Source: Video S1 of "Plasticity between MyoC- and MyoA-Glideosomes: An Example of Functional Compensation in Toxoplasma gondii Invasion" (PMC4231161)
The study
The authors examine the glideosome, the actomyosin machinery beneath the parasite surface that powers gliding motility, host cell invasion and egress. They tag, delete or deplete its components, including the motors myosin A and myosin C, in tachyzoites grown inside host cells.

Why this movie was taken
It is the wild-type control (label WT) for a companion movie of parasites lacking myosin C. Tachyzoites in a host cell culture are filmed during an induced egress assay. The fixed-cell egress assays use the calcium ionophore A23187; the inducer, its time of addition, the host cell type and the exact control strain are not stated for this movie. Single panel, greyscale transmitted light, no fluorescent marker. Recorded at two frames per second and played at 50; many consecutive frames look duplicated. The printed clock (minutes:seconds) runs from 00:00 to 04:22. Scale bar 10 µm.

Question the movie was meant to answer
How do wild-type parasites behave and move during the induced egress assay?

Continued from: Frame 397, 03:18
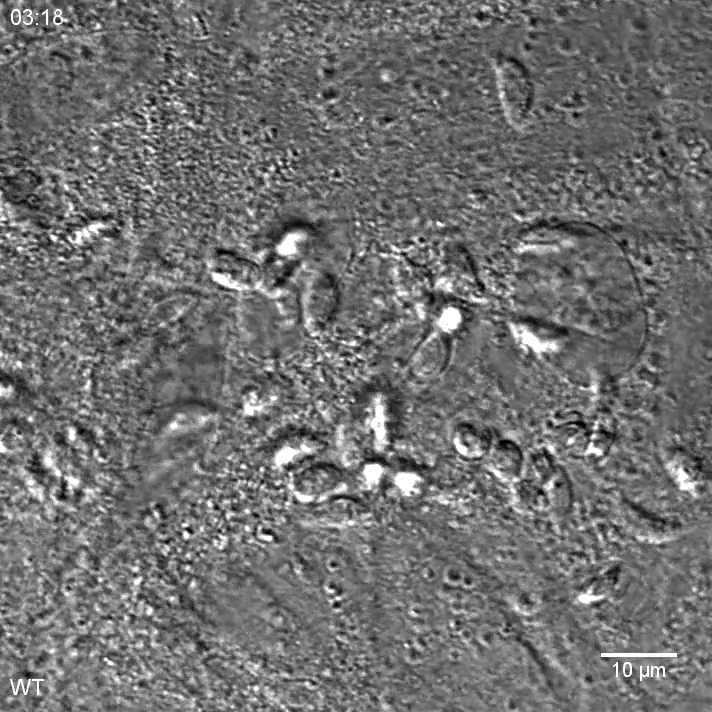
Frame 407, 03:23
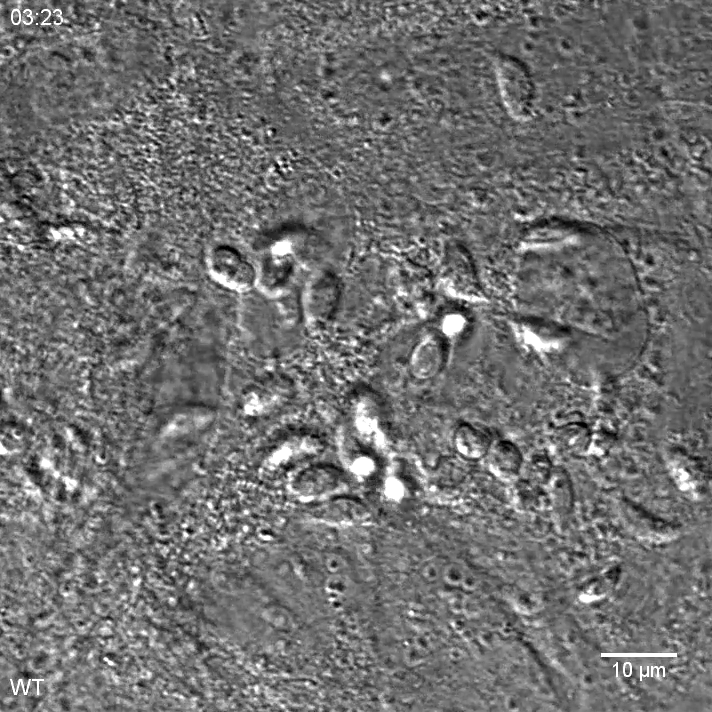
Freed tachyzoites keep pulling against shared or held points, but none clearly breaks away. In the lower cluster, the two compact spots stay separate, each shifting about 2 µm while the line between them rotates by roughly 20°. This supports two end-on parasites over one arched body. Their upright neighbour broadens and leans, with its inner end pointing toward the pair, so local traction or neighbours pushing could be turning the group.

In the upper cluster, the flat-lying parasite shortens and tilts more steeply while the body beside it resolves into a rounder profile, probably as both tip toward end-on.

The compact parasite in the vacated area creeps under 1 µm. Its attached teardrop becomes a shorter, sharper oval, about 4 by 6 µm. This weakens the stretched-membrane reading somewhat: a second tachyzoite tilting at a joined end fits, though a relaxing vesicle or refocusing could look alike.

The glider beyond the rosettes stays put, another pause consistent with intermittent traction, while the rounded, bleb-like profiles hold their positions.

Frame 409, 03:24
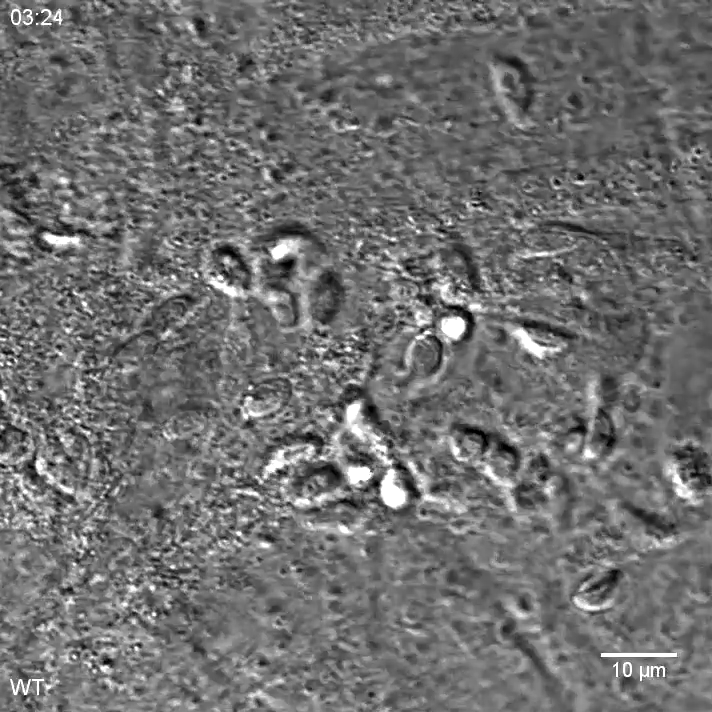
The freed tachyzoites hold their places over this roughly one-second interval. Almost every parasite and the host texture change together in a single step and then stay the same, so a focus shift explains most of the difference rather than motility.

The new plane does show that parasites occupy several depths around the host cells. A slender, probably single tachyzoite becomes visible below the upper cluster, and the glider beyond the rosettes shows an internal round structure, possibly its nucleus, without advancing. In the lower cluster, the two end-on parasites remain distinct and one looks longer, further supporting two bodies.

The oval beside the compact parasite now looks rounder, with a faint curved band trailing beneath it. Its outline clearly depends on focus, so the shortening noted at 03:23 should not count against stretched membrane; a second tachyzoite also remains possible. The bleb-like profiles stay put.

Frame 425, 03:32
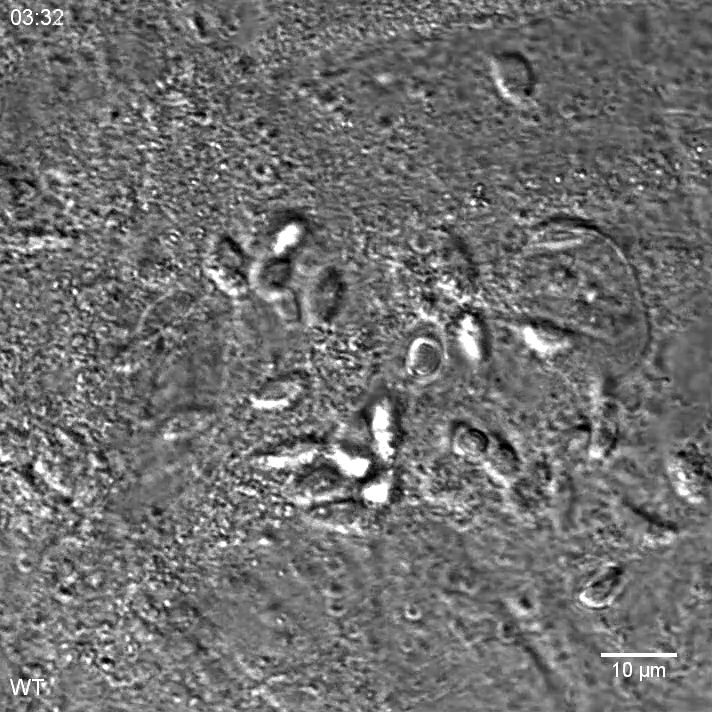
Freed tachyzoites are still turning more than travelling, but the compact parasite in the vacated area now separates from the profile it seemed to drag. It tips from end-on to lying obliquely between about 03:28 and 03:29, its visible length reaching roughly 6-7 µm. Meanwhile the oval beside it rounds up and a gap opens between them. Such rounding fits a membrane vesicle relaxing once traction is released, tilting the balance back toward stretched membrane; a second parasite turning end-on remains possible.

In the lower cluster, one end-on parasite tilts and lengthens toward the other, which shifts 2-3 µm inward. The leaning parasite above them becomes upright mostly after 03:30. They stay close together, consistent with motility working against a shared anchorage.

The smooth oval on the far side of the vacated area, about 18 by 20 µm, keeps its sharp, thin edge once the field refocuses. Its size, smooth ground and dense nucleolus-like inclusions make it probably the host nucleus, like the one in a neighbouring cell. Its crisp edge may mean the surrounding host cytoplasm has thinned or been lost. Parasites lie along it. The glider broadens without clearly advancing.

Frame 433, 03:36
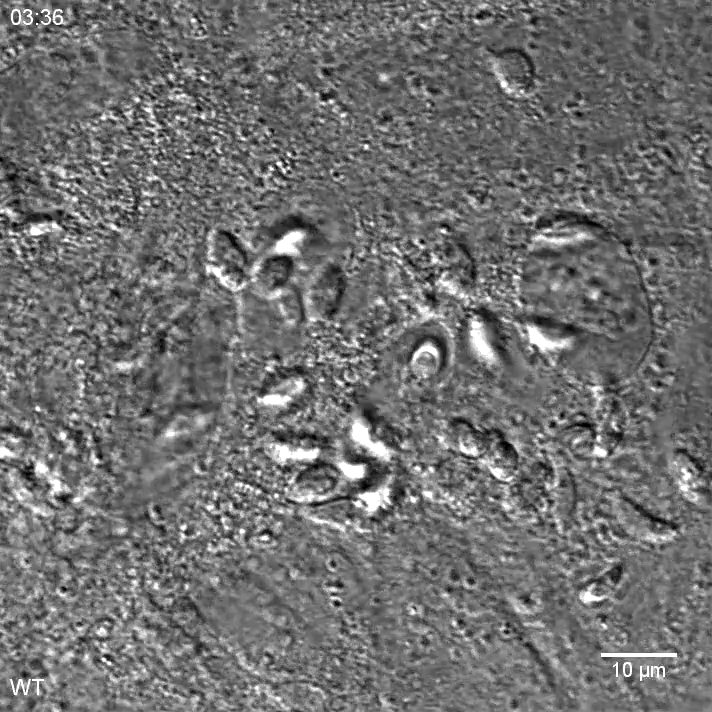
Freed tachyzoites still spend their motility on turning while held in place. In the lower cluster, the upright parasite broadens at about 03:34, then swings its outer end roughly 3 µm toward its neighbours by 03:36, while its inner end barely moves. The swing comes after an abrupt focus shift at about 03:33, so refocusing alone does not explain it. Glideosome traction pivoting a body held at one end would fit, though a push from the adjoining parasites is possible.

The formerly compact parasite in the vacated area leans further and shifts about 2 µm away from its old partner. In the new focal plane that partner becomes a highly refractile core within a halo, resembling an end-on tachyzoite. This weakens the relaxing-vesicle reading from 03:32 without excluding it.

The smooth oval on the far side of the vacated area keeps its size, place and internal bodies across the refocus, as the host nucleus should. Two parasites lie against it without visibly entering.

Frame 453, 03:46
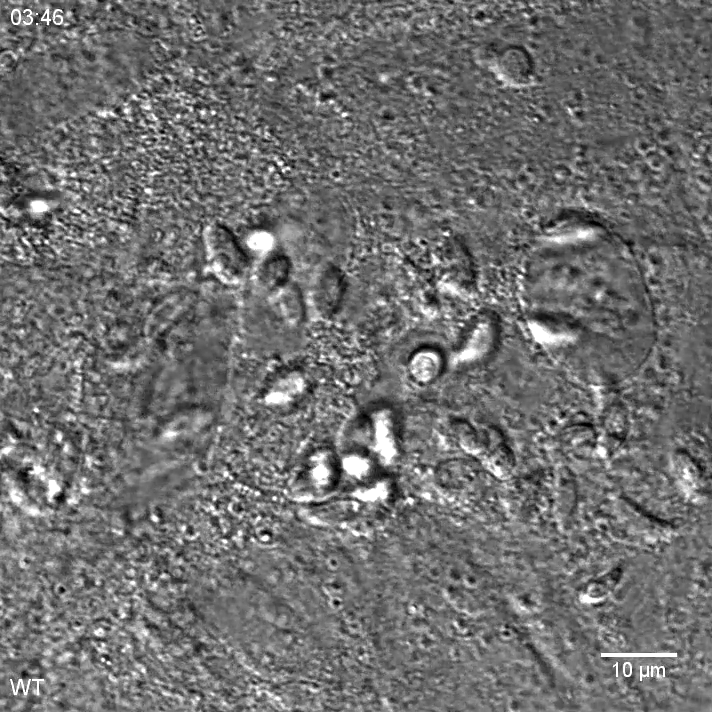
Freed tachyzoites keep rotating around held ends, and the one in the vacated area swings back toward the partner it had left. It comes upright by 03:41, then its free end sweeps about 5-6 µm, leaving its tapered tip beside the partner by 03:44, while its far end shifts only a micrometre or two. This pivot fits twirling on an anchored end, although a surviving tether could also have drawn the tip back; the gap seen at 03:32 therefore did not mark a lasting separation. The partner sharpens into a stationary round body about 4 µm wide, compatible with an end-on parasite or a vesicle.

In the lower cluster, the upright parasite straightens by 03:39. Its flat neighbour shortens to a compact spot by 03:42, moving about 3 µm inward, probably by tipping end-on. The flat parasite in the upper cluster does likewise, more gradually. Such re-tilting without escape suggests that motility persists but traction is poorly directed, or an end stays held. The glider and the parasites along the host nucleus barely move.

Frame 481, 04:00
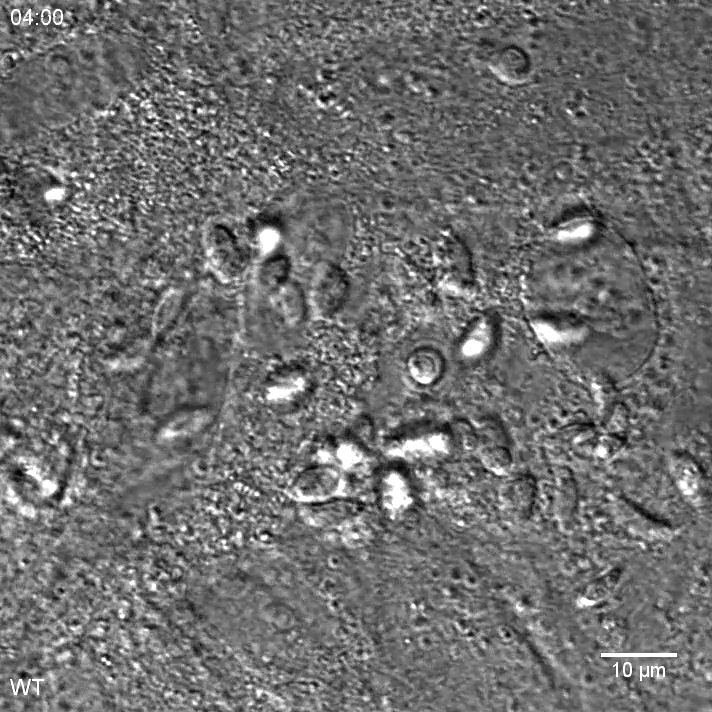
Held parasites in the lower cluster still generate strong motility, now seen as their clearest pivot so far. The upright tachyzoite stays put until about 03:50, then swings through roughly 80° to lie nearly flat by 04:00. Its outer end sweeps about 8-9 µm while its inner end shifts only 1-2 µm. With its length largely kept, this is rotation around an anchored end rather than gliding. In other work, tachyzoites can spin upright on their posterior pole (PMC9613666), so basal attachment is likely, but the poles cannot be told apart here.

The parasite below it tips end-on by 03:53 and comes down at a new angle by 03:55, a few micrometres farther out. The two splay apart without a clear escape, although one pushing the other could contribute.

In the vacated area, the tapered tip withdraws from the round partner by about 03:50. The partner does not follow, so any surviving tether exerts little pull; its steady 4 µm roundness leans toward a vesicle, though an immobile end-on parasite remains possible. The glider and the parasites along the host nucleus hardly move.

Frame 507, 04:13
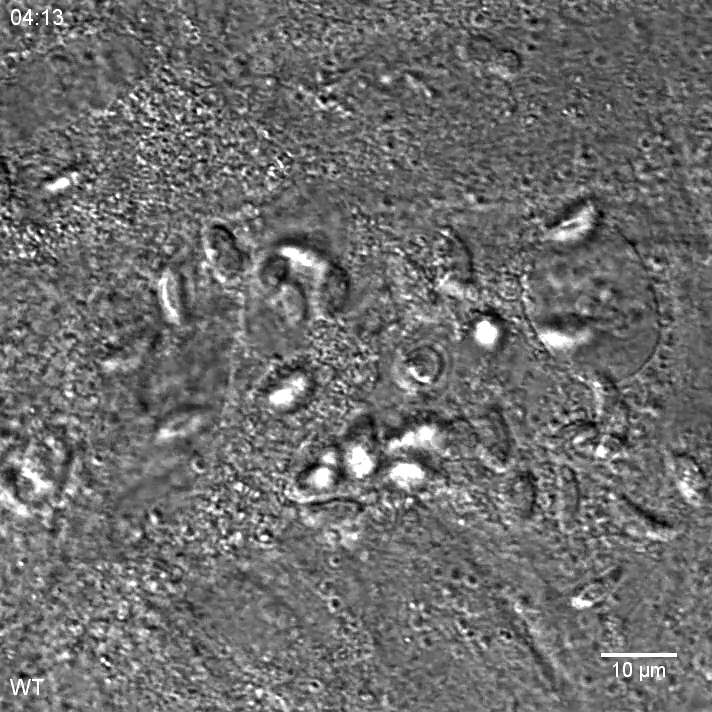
Held tachyzoites keep bending and re-tilting rather than escaping, and a compact parasite in the upper cluster now arches over its neighbours. It stays end-on until about 04:04, leans by 04:06-04:08, then comes down as an arc roughly 8 µm long by 04:13, one end near its starting point. Such curvature fits traction on a flexible body whose other end is held, though draping over its neighbours could shape it.

In the lower cluster, the parasite that had swung flat shortens and tilts after 04:08, while the one below becomes compact by 04:08 and then broadens sideways. Beside them, a highly refractile spot shows over a hollow-looking oval from about 04:08. The oval keeps its outline, so this is probably a separate tachyzoite tipping end-on over or inside an empty bleb or vacuole remnant, as one seemed to do there around 03:45.

In the vacated area, the oblique parasite tips end-on by 04:11. Its round partner blurs into widening rings without moving sideways, probably leaving focus, so its identity remains unresolved.

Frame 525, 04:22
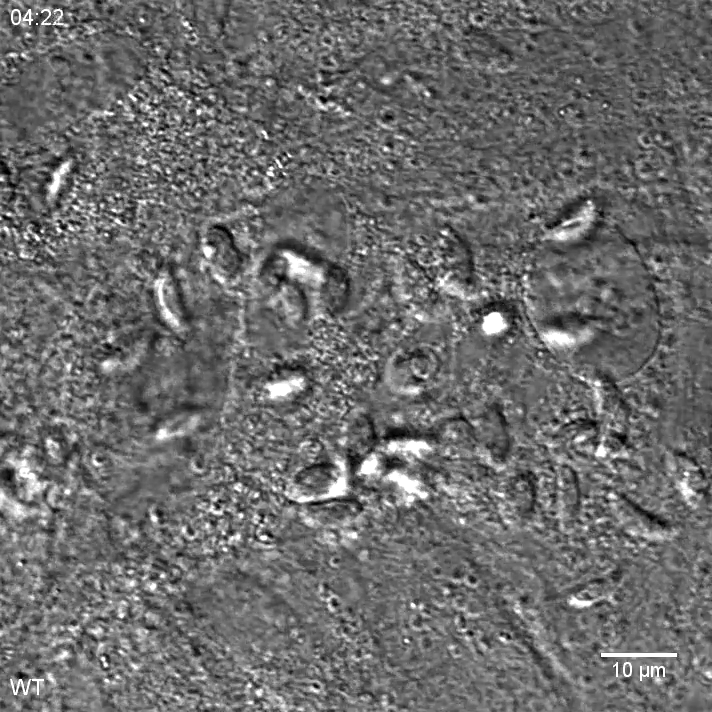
Held tachyzoites in the lower cluster keep changing places as recording ends, again without a clear escape. The refractile parasite over the hollow oval tilts down by 04:16, briefly forming a V with its neighbour, then comes to lie along the oval's edge by 04:17, about 3 µm away, and stays there. The oval remains behind, empty-looking, which supports a bleb or vacuole remnant with a separate parasite over or inside it. The neighbour shifts toward two others, one of which lies flatter, so three bodies now radiate from nearly one point, fitting a shared anchorage, though crowding could do the same.

A solitary tachyzoite far from the clusters swings upright and lengthens between 04:16 and 04:17, so turning needs no neighbours to push. The end-on parasite in the vacated area creeps under 2 µm.

About two minutes after dispersal, these wild-type parasites remain motile, but most of those still visible have travelled little.

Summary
Toxoplasma tachyzoites divide inside a vacuole as rosettes joined basally (PMC9613666). In other work, rising calcium triggers microneme secretion of adhesins and a perforin-like protein, while myosin A drives actin-based gliding. None of these molecules is visible here.

Until about 01:40, two large rosettes stayed together while a few already-free parasites turned or travelled nearby. The adjoining rosette stirred first, from about 01:40. By 01:53-01:55 a third vacuole was thinning and a parasite had emerged from the adjoining rosette; the bigger rosette broke up at about 02:00-02:05. A refocus at 01:47-01:51 hides part of this. The far-left group and the two-parasite vacuole rearranged only from about 02:43-02:55.

Outward movement came in bursts until about 02:52. One parasite left the edge of the vacated area and glided lengthwise at about 0.6 µm/s until 03:03, briefly exceeded 1 µm/s around 03:12, then paused; by 04:22 it was gone from that spot, through departure or defocus. Most others tipped, bent or pivoted close to the emptied rosettes, including an approximately 80° swing at 03:50-04:00. Thin-walled spheres about 5 µm wide, probably host blebs or vacuole remnants, rounded up beside them.

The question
Wild-type parasites held formation, dispersed within about 20-25 s, then moved in bursts, more by pivoting and tilting than by sustained gliding. The movie answers the question partly. Dispersal is clear when 01:44 is compared with 02:05-02:16, and gliding is best supported at 02:52-03:12. Later pivoting is clearest at 03:50-04:00, and many parasites are still close by at 04:22.

The movie cannot give latency after induction, because the inducer's timing is unknown, nor show membrane rupture. Tipping and focus changes hide many paths, and passive motion remains possible for some parasites. In the companion MyoC-KO movie a rosette is intact at 02:16 and dispersed by 02:44; with one field each and unknown induction times, no contribution of myosin C can be read from the pair.

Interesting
1. Three neighbouring vacuoles broke up within about 25 s of first stirring, while others changed about a minute later. The three adjoin one probable host nucleus, so they may share a host cell and its calcium or ion changes, or one rupture may trigger the next. The groups farther left also slid together by 3-4 µm away from the emptied cell between about 02:15 and 02:52, suggesting host retraction. Timing is fairly certain, cause is not. Parasite and host calcium reporters, with localised uncaging, could test this.

2. Many parasites pivoted around one end (03:36-04:00). Residual-body connections or basal adhesion could hold them. Pivoting is well supported, but which end is held is unknown. Apical and basal markers with a residual-body label in 3D would tell.

3. A smooth oval about 18 by 20 µm with nucleolus-like bodies, hard to see at first, gained a faint edge by about 02:00 and a sharp one by 02:47. It is probably the host nucleus. Loss of surrounding cytoplasm or host permeabilisation could make it stand out, though refocusing contributes. I am fairly confident of the nucleus, not of the cause. A nuclear envelope marker with a dye that enters only leaky cells, plus ionophore on uninfected cells, would distinguish these.

